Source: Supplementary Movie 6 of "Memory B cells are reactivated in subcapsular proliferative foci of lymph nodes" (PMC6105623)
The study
The authors transfer B cells specific for hen egg lysozyme (SWHEL) and OT2 T cells into mice, immunise with HEL-OVA, wait at least 28 days, immunise again, and film the draining inguinal lymph node in the living, anaesthetised mouse by two-photon microscopy.

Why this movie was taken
To follow the responding B cells 5 days after the second immunisation, according to whether they express Blimp-1, a plasma cell marker. SWHEL B cells carry tdTomato (red) and a Blimp-1 GFP reporter; Blimp-1+ B cells appear yellow (red plus green). OT2 T cells, labelled Tfh, are cyan. Injected anti-CD169 antibody marks subcapsular sinus macrophages (pink). Second harmonic signal (SHG, blue) shows the capsule. Maximum intensity projection, 360 × 360 × 20 µm. The first half shows the cells; the second half shows computed tracks of Blimp-1+ (yellow) and Blimp-1-negative (red) B cells. Scale bar 50 µm; clock in h:mm:ss. Stacks in this study were typically taken every 30 s for about 30 min.

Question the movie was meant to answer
Where are the B cells with and without Blimp-1, and how does each group move?

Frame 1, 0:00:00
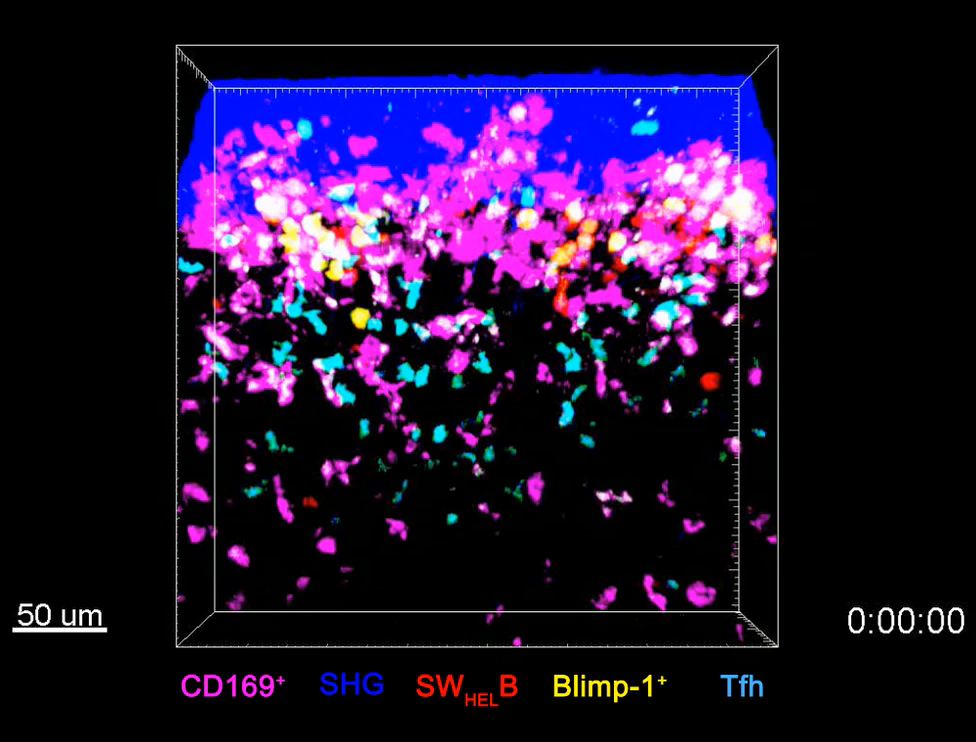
This is the outer cortex of a draining lymph node, where lymph entering beneath the collagen capsule passes a layer of CD169+ subcapsular sinus macrophages. From other work, these macrophages capture lymph-borne antigen and relay it to B cells just below (PMC6413714), and B cells that process antigen can then recruit help from T cells. Responding B cells may turn on Blimp-1, the transcription factor that shuts down the B cell programme and drives antibody secretion; classically, plasma cells then leave for the medulla. The movie asks whether, five days into recall, Blimp-1+ and Blimp-1-negative cells occupy different places and move differently.

At this moment the recall response is already producing Blimp-1+ cells, and HEL-specific B cells of both kinds concentrate among the macrophages under the capsule. Blimp-1+ cells are mostly rounded and clustered; one lies just deeper. Some Blimp-1-negative cells sit beside them, and a few are scattered deeper; an elongated profile at one focus edge could be a crawling cell or a short chain of abutting cells. Cells with weak reporter signal may be starting to express Blimp-1, although overlap in the projection could mimic this. OT2 T cells mostly occupy the tissue beneath, with some reaching the macrophage layer, probably close enough to help. Movement cannot yet be judged.

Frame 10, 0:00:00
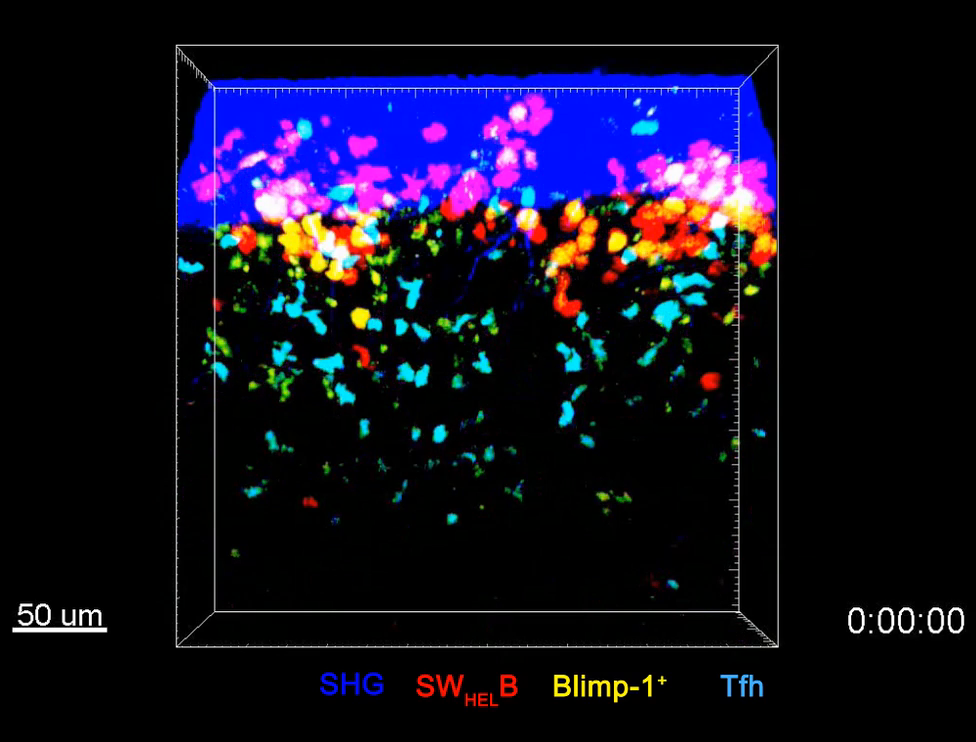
No biological time has passed: the clock is still at zero and the cells have not moved, but the macrophage signal has been removed. This shows that the subcapsular response is larger than it appeared. HEL-specific B cells pack into two dense foci against the capsule, joined by a sparser row, with Blimp-1+, Blimp-1-negative and intermediate cells intermixed. My first note undercounted the Blimp-1-negative cells, which the macrophages were hiding. Rounded cells still pink over the capsule are probably B cells whose tdTomato overlaps the collagen signal, rather than macrophages.

This mixture fits memory B cells reactivating and differentiating locally, although one moment cannot exclude arrival from elsewhere. A bent Blimp-1-negative cell among the deeper T cells has a shape typical of crawling. OT2 T cells remain mostly beneath the foci, with a few at their edges. Small, irregular GFP-channel bodies without tdTomato often lie where CD169+ cells were, so they are probably autofluorescent macrophages, not plasma cells.

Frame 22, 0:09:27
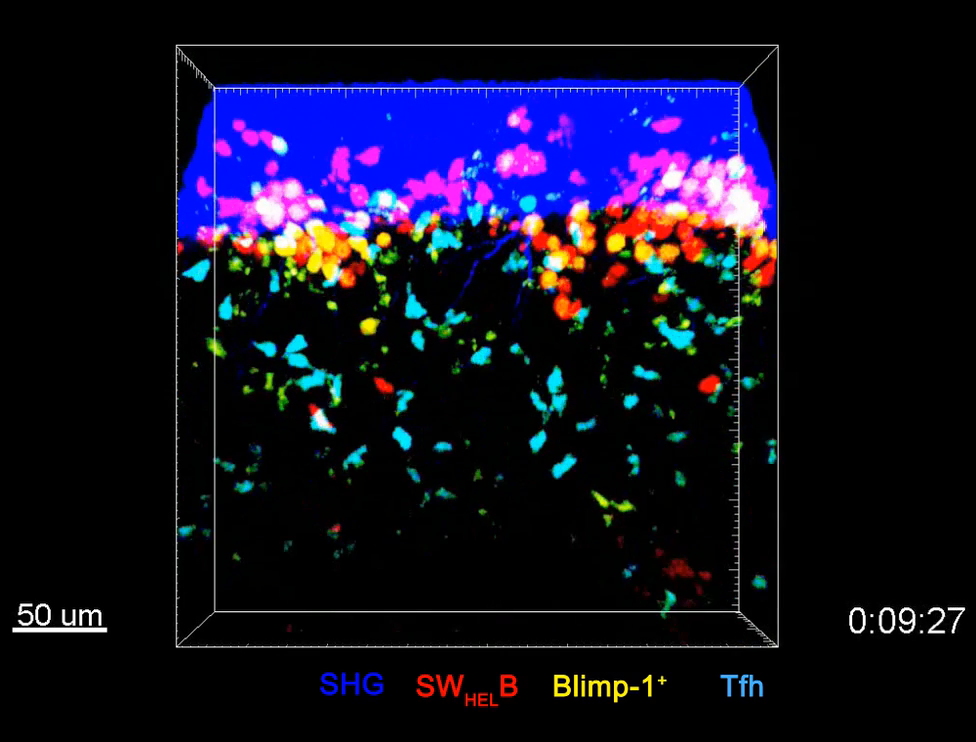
The response is splitting into two behaviours: Blimp-1+ cells stay put while many Blimp-1-negative cells keep scanning. Over nine minutes the Blimp-1+ foci keep their places and rounded shapes, and the lone deeper Blimp-1+ cell shifts only a few micrometres, little more than tissue drift. This fits early plasma cells retained at the subcapsular site, probably by adhesion or local cues.

The bent Blimp-1-negative cell crawled about 20 µm deeper in roughly three minutes, met a T cell as it came to rest, then rounded up and stayed after the overlap ended. A second moved about 20 µm toward the capsule and for the last two minutes has overlapped an OT2 T cell, possibly receiving help, though projection could place them together falsely. OT2 T cells rearrange throughout, as expected of searching helpers.

The rounded bodies over the capsule also change places, supporting their being Blimp-1-negative B cells. The elongated profile at the focus edge resolves into a chain of abutting cells, at least one with some Blimp-1 signal; the chain rearranges but hardly travels.

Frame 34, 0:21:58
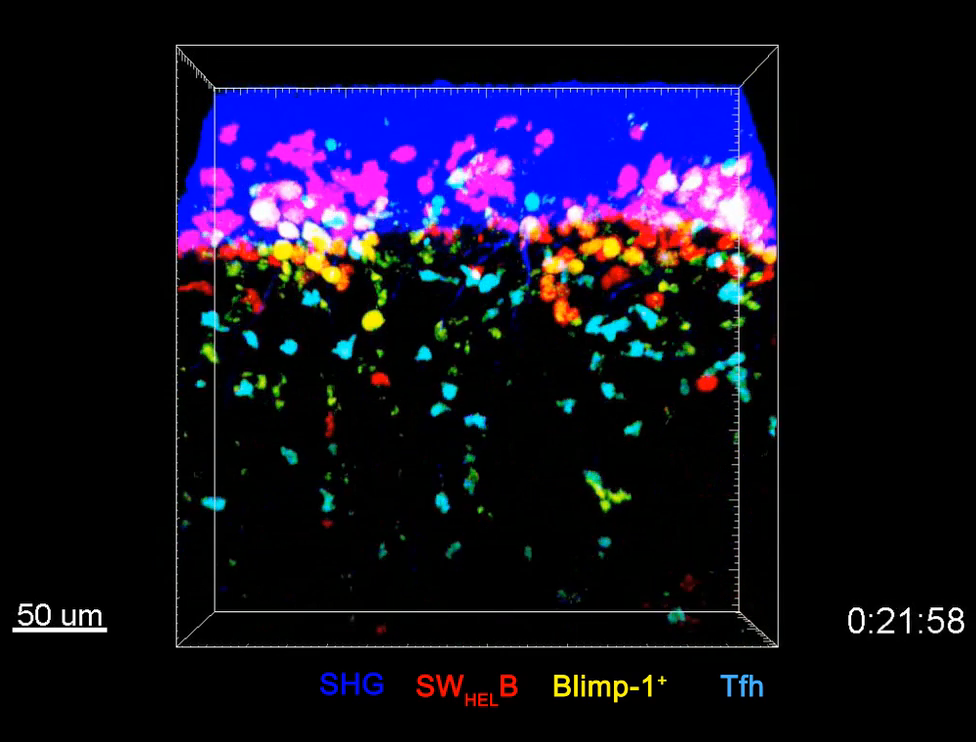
Blimp-1+ cells remain anchored for another twelve minutes, whereas Blimp-1-negative cells prove mixed: some migrate, others hold position while T cells come to them. Blimp-1+ cells in both foci largely keep their places. The lone deeper one also stays; its larger, brighter profile probably reflects a shift in depth, not rising Blimp-1.

Two deeper Blimp-1-negative cells barely travel, so my "many keep scanning" was too broad for this region. OT2 T cells overlap one for about three minutes and the other, on and off, for about seven, before moving off. The B cell overlapped by a T cell earlier keeps one at its edge for about four more minutes and disappears just after the overlap grows again, probably out of the thin imaged slab. Contacts of roughly three to seven minutes fit T cells sampling antigen on B cells, although help delivery is not visible and projection can mimic contact.

Meanwhile, elongated Blimp-1-negative cells appear beneath one focus, and those over the capsule rearrange extensively, consistent with active patrol along the subcapsular region.

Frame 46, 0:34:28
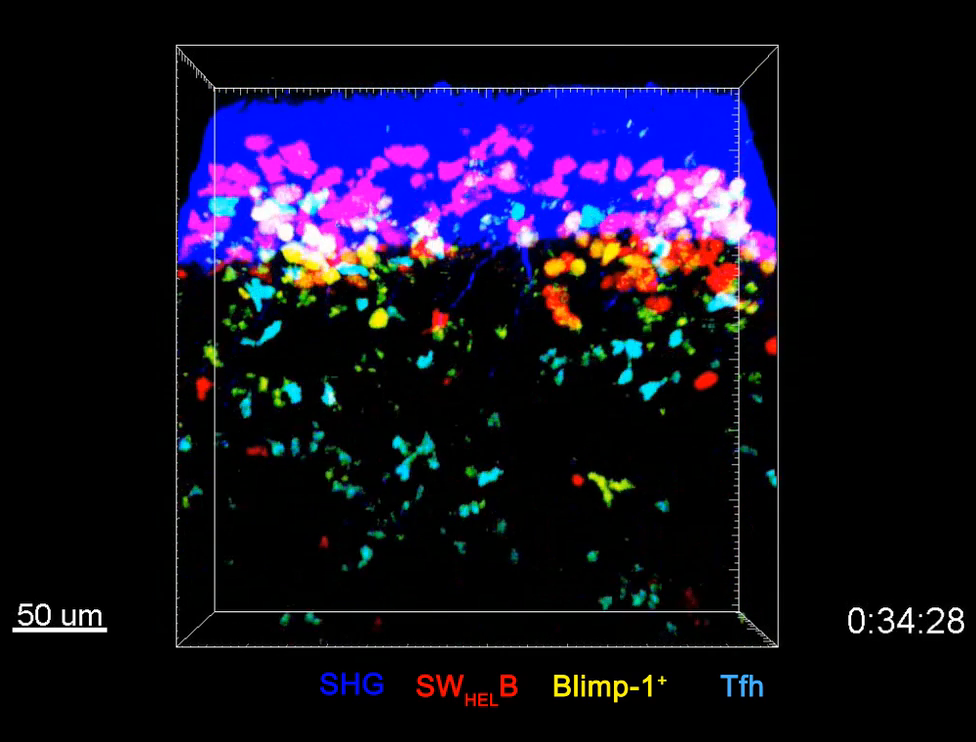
Motility now separates the B cells even within one niche: Blimp-1+ cells stay retained beneath the capsule while Blimp-1-negative neighbours migrate past them. Both Blimp-1+ foci and the lone deeper Blimp-1+ cell keep their places apart from slight tissue drift. Cells over the capsule that carry GFP as well as tdTomato, probably Blimp-1+, also stay grouped, whereas the Blimp-1-negative cells around them reshuffle. Location alone therefore cannot explain the arrest; altered adhesion or chemoattractant response during differentiation might.

Deeper down, Blimp-1-negative cells travel without a shared direction. One crawls about 40 µm obliquely in the last four minutes, roughly 10 µm/min, about 25 µm of it toward the capsule, while another covers about 40 µm the opposite way, deeper, in seven minutes. The longest run carries a cell more than 70 µm in ten minutes, up to and past a fixed, branched body, probably an autofluorescent macrophage or stromal cell. Of the two deeper cells I called barely mobile, one has left its place after a T cell and another B cell reached it, so it was probably pausing; the other remains. OT2 T cells keep redistributing, gathering briefly beneath one focus.

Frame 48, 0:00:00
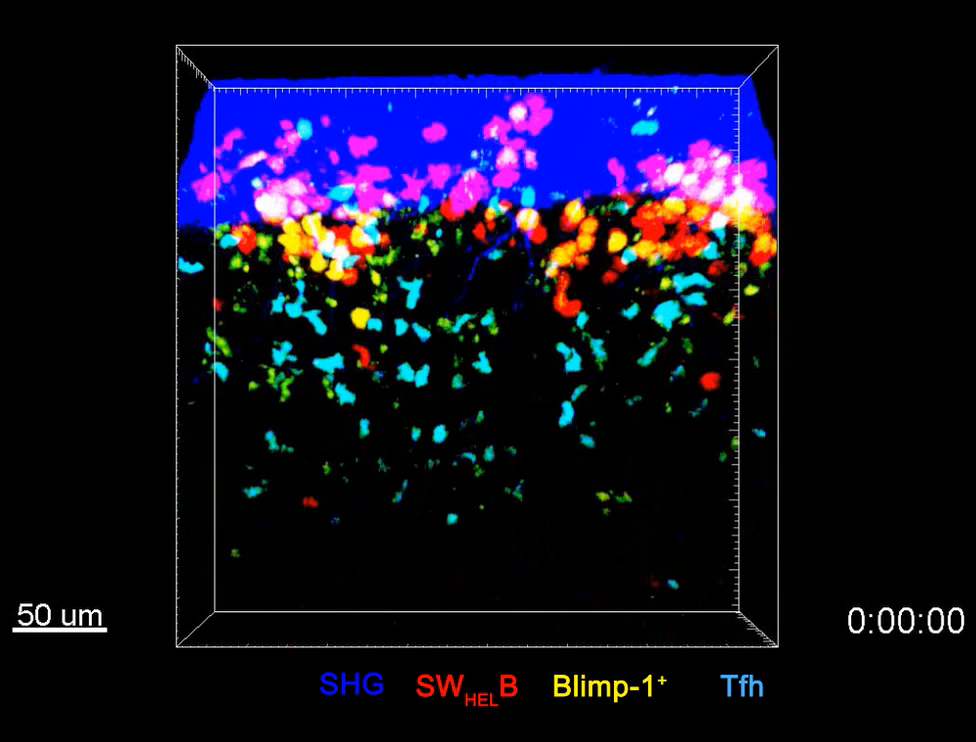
The cells have not moved back: the clock has returned to zero because the recording restarts, so this is the starting arrangement again, now useful for judging net displacement. In the last minute before the restart, the climbing Blimp-1-negative cell advanced about another 10 µm, reaching a collagen strand. Its steady pace fits persistent migration, but another cell crawled deeper over the same period, so no common cue is evident.

Across the 35 minutes, Blimp-1+ cells persist in both foci. The lone deeper Blimp-1+ cell shifts at most about 15 µm relative to that strand, so "retained" is better read as very slow than immobile. The bent Blimp-1-negative cell near it at the start is no longer there by the end.

One caution: the B cells lying over the capsule are fewer here than at the end, but the capsule's edge also extended over the foci as the tissue drifted. That rise therefore cannot be taken as recruitment. The chain of cells at the focus edge looks more Blimp-1+ by the end, but a Blimp-1+ neighbour has closed up against it, so overlap explains this better than induction.

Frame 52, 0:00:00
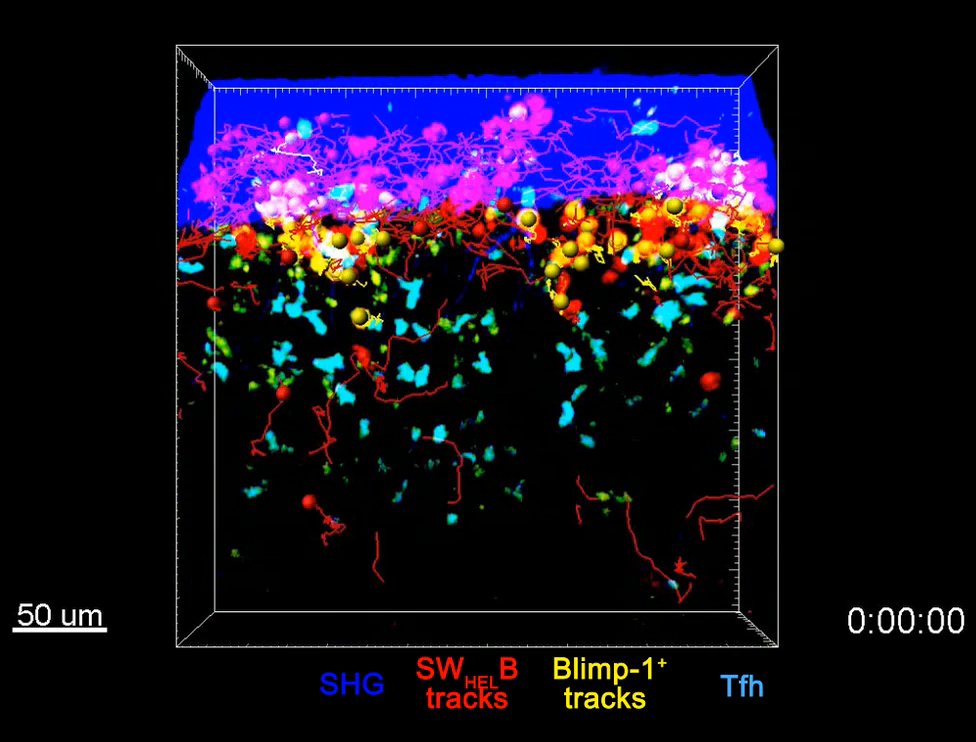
The same starting moment now carries the cells' paths computed across the recording, and these support a motility split: Blimp-1-negative B cells patrol, while Blimp-1+ cells are largely confined. Blimp-1-negative paths form a dense mesh along the subcapsular band, where antigen-bearing macrophages lie, so these cells may be surveying for antigen. Sparser paths cross the T cell-containing tissue beneath, some extending roughly 50 µm or more. Many have no cell marked on them yet, suggesting that cells enter the imaged slab later, although broken tracks could also explain this.

Blimp-1+ paths are mostly short knots within the foci, fitting local retention. A few are longer, including one of about 25 µm over the capsule, so confinement is not absolute. Some Blimp-1-negative cells also barely travel: a deep one makes a tight, tangled path. Blimp-1 status therefore shifts the odds of moving rather than fixing them.

The chain at the focus edge carries a Blimp-1+ marker on one member and a short, knotted Blimp-1-negative path beside it, so cells of both kinds sit nearly still side by side there.

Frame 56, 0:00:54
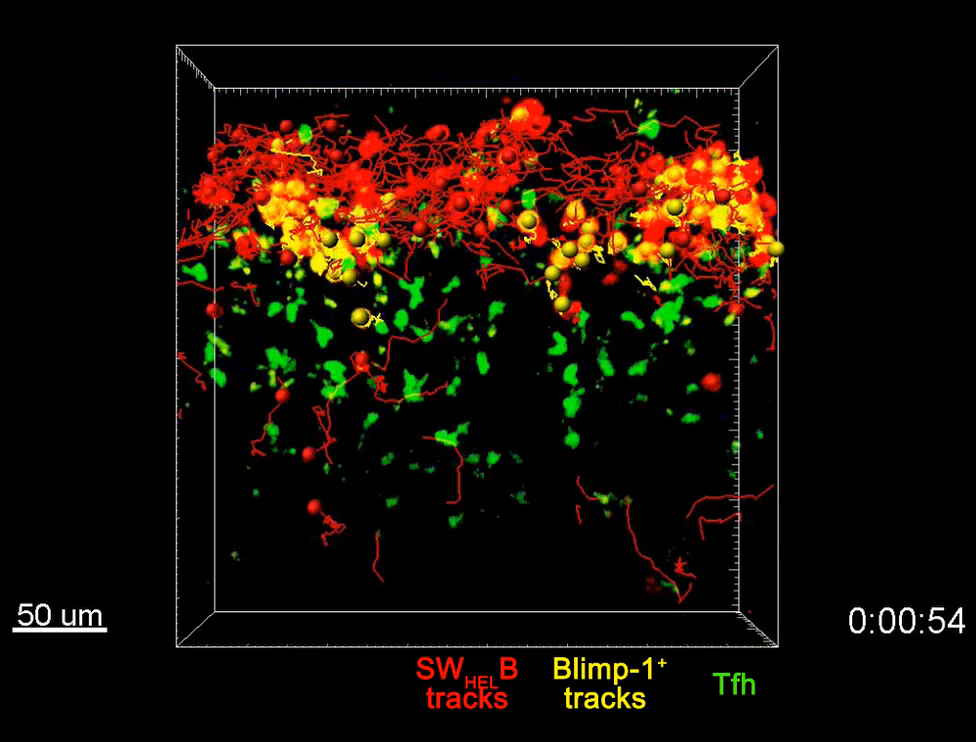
Within a minute most Blimp-1+ cells hardly move, while the T cells around them already change shape and position. Most Blimp-1+ markers stay within about 2 µm; one in a focus shifts roughly 5 µm, fitting local jostling rather than departure. The exception lies over the capsule: a cell marked Blimp-1+, with weaker reporter signal than cells in the focus below, steps about 8 µm along its path. Beneath, OT2 T cells round up, elongate or step a few micrometres, as expected of searching helpers. The deep Blimp-1-negative cell with the tangled path creeps about 4 µm, and another Blimp-1-negative cell is newly marked near it, consistent with entry into the slab or a track starting late.

With the collagen signal removed, most cells over the capsule can be sorted into Blimp-1-negative and Blimp-1+ B cells, supporting my earlier readings. Both foci therefore extend under the capsule, intermixed with the patrolling cells' mesh, and two Blimp-1+ cells lie apart from them. T cells now display in the GFP channel alone, so a T cell overlapping a Blimp-1-negative B cell could mimic Blimp-1 expression.

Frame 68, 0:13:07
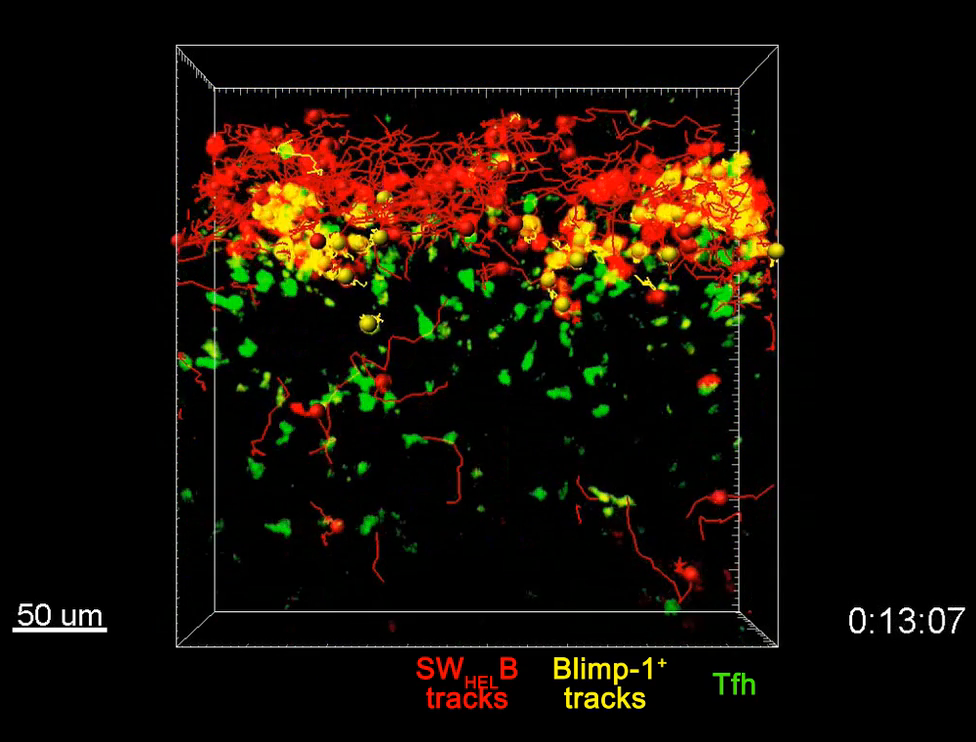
Over twelve minutes most Blimp-1+ cells stay confined, while Blimp-1-negative cells below alternate travel with pauses. Most Blimp-1+ markers that can be followed shift by about 5 µm or less, including the lone deeper cell, so differentiated cells hold station even as neighbours pass. Over the capsule, however, the cell with weak reporter signal runs more than 25 µm between about three and six minutes, as fast as a Blimp-1-negative cell, and then its path ends; the other isolated Blimp-1+ cell there stays put but is no longer marked after about nine minutes.

One deep Blimp-1-negative cell crawls about 16 µm by four minutes, then stops. An OT2 T cell overlaps it during that last step and leaves within about a minute, so contact may have helped arrest it but is not needed to hold it. Another climbs about 25 µm toward the capsule. A T cell overlaps it from about seven minutes and it looks partly Blimp-1+ at nine, then reverts, confirming that overlap can mimic induction.

Two more appear, one deep and one at the side of the volume, each moving about 20 µm in two to three minutes; the deep one then vanishes. This favours cells crossing the thin slab as one source of unoccupied tracks. The tangled-path cell creeps only about 15 µm, so Blimp-1-negative motility remains uneven.

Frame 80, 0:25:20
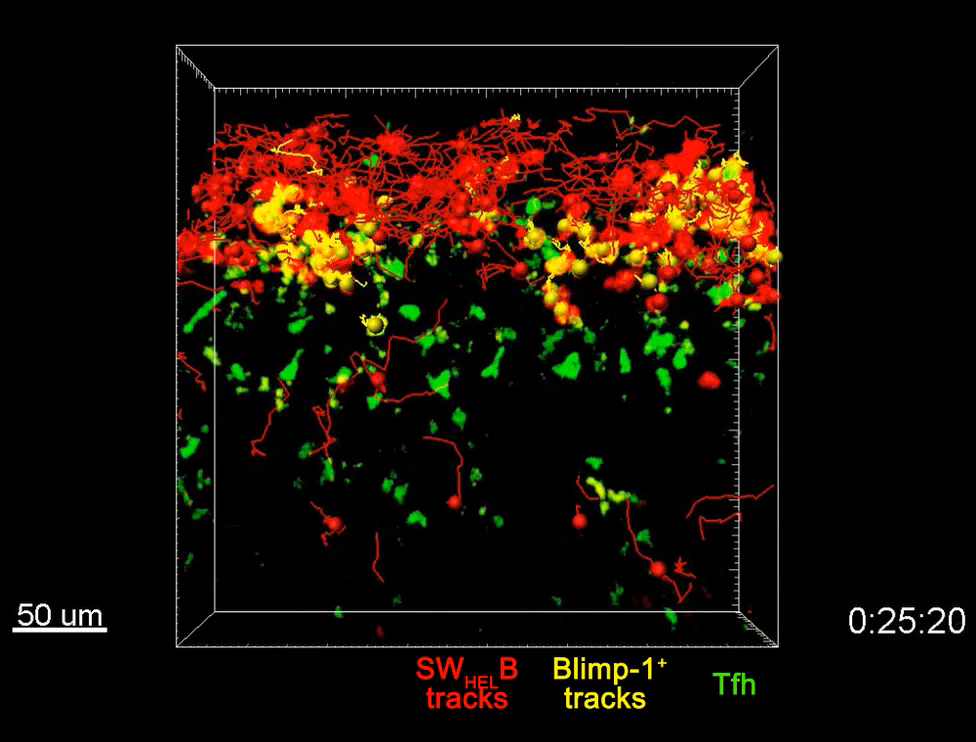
The motility split holds for another twelve minutes: Blimp-1+ cells remain retained while individual Blimp-1-negative cells alternate long pauses with fast runs. Blimp-1+ cells that can be followed in both foci shift only about 3–5 µm, often in the same direction, so much of this is probably tissue drift.

A Blimp-1-negative cell below climbs roughly 35 µm toward the capsule in six minutes, peaking near 10 µm/min. Another, newly marked at depth, runs about 20 µm capsule-ward in two minutes. The deep cell that stopped earlier stays put as OT2 T cells pass, so arrest can last without a visible lasting partner. A third stationary cell looks partly Blimp-1+ for several minutes, most strongly near 0:15, then reverts, again from T cell overlap. New cells appearing on previously empty paths strengthen the case for entry into the slab.

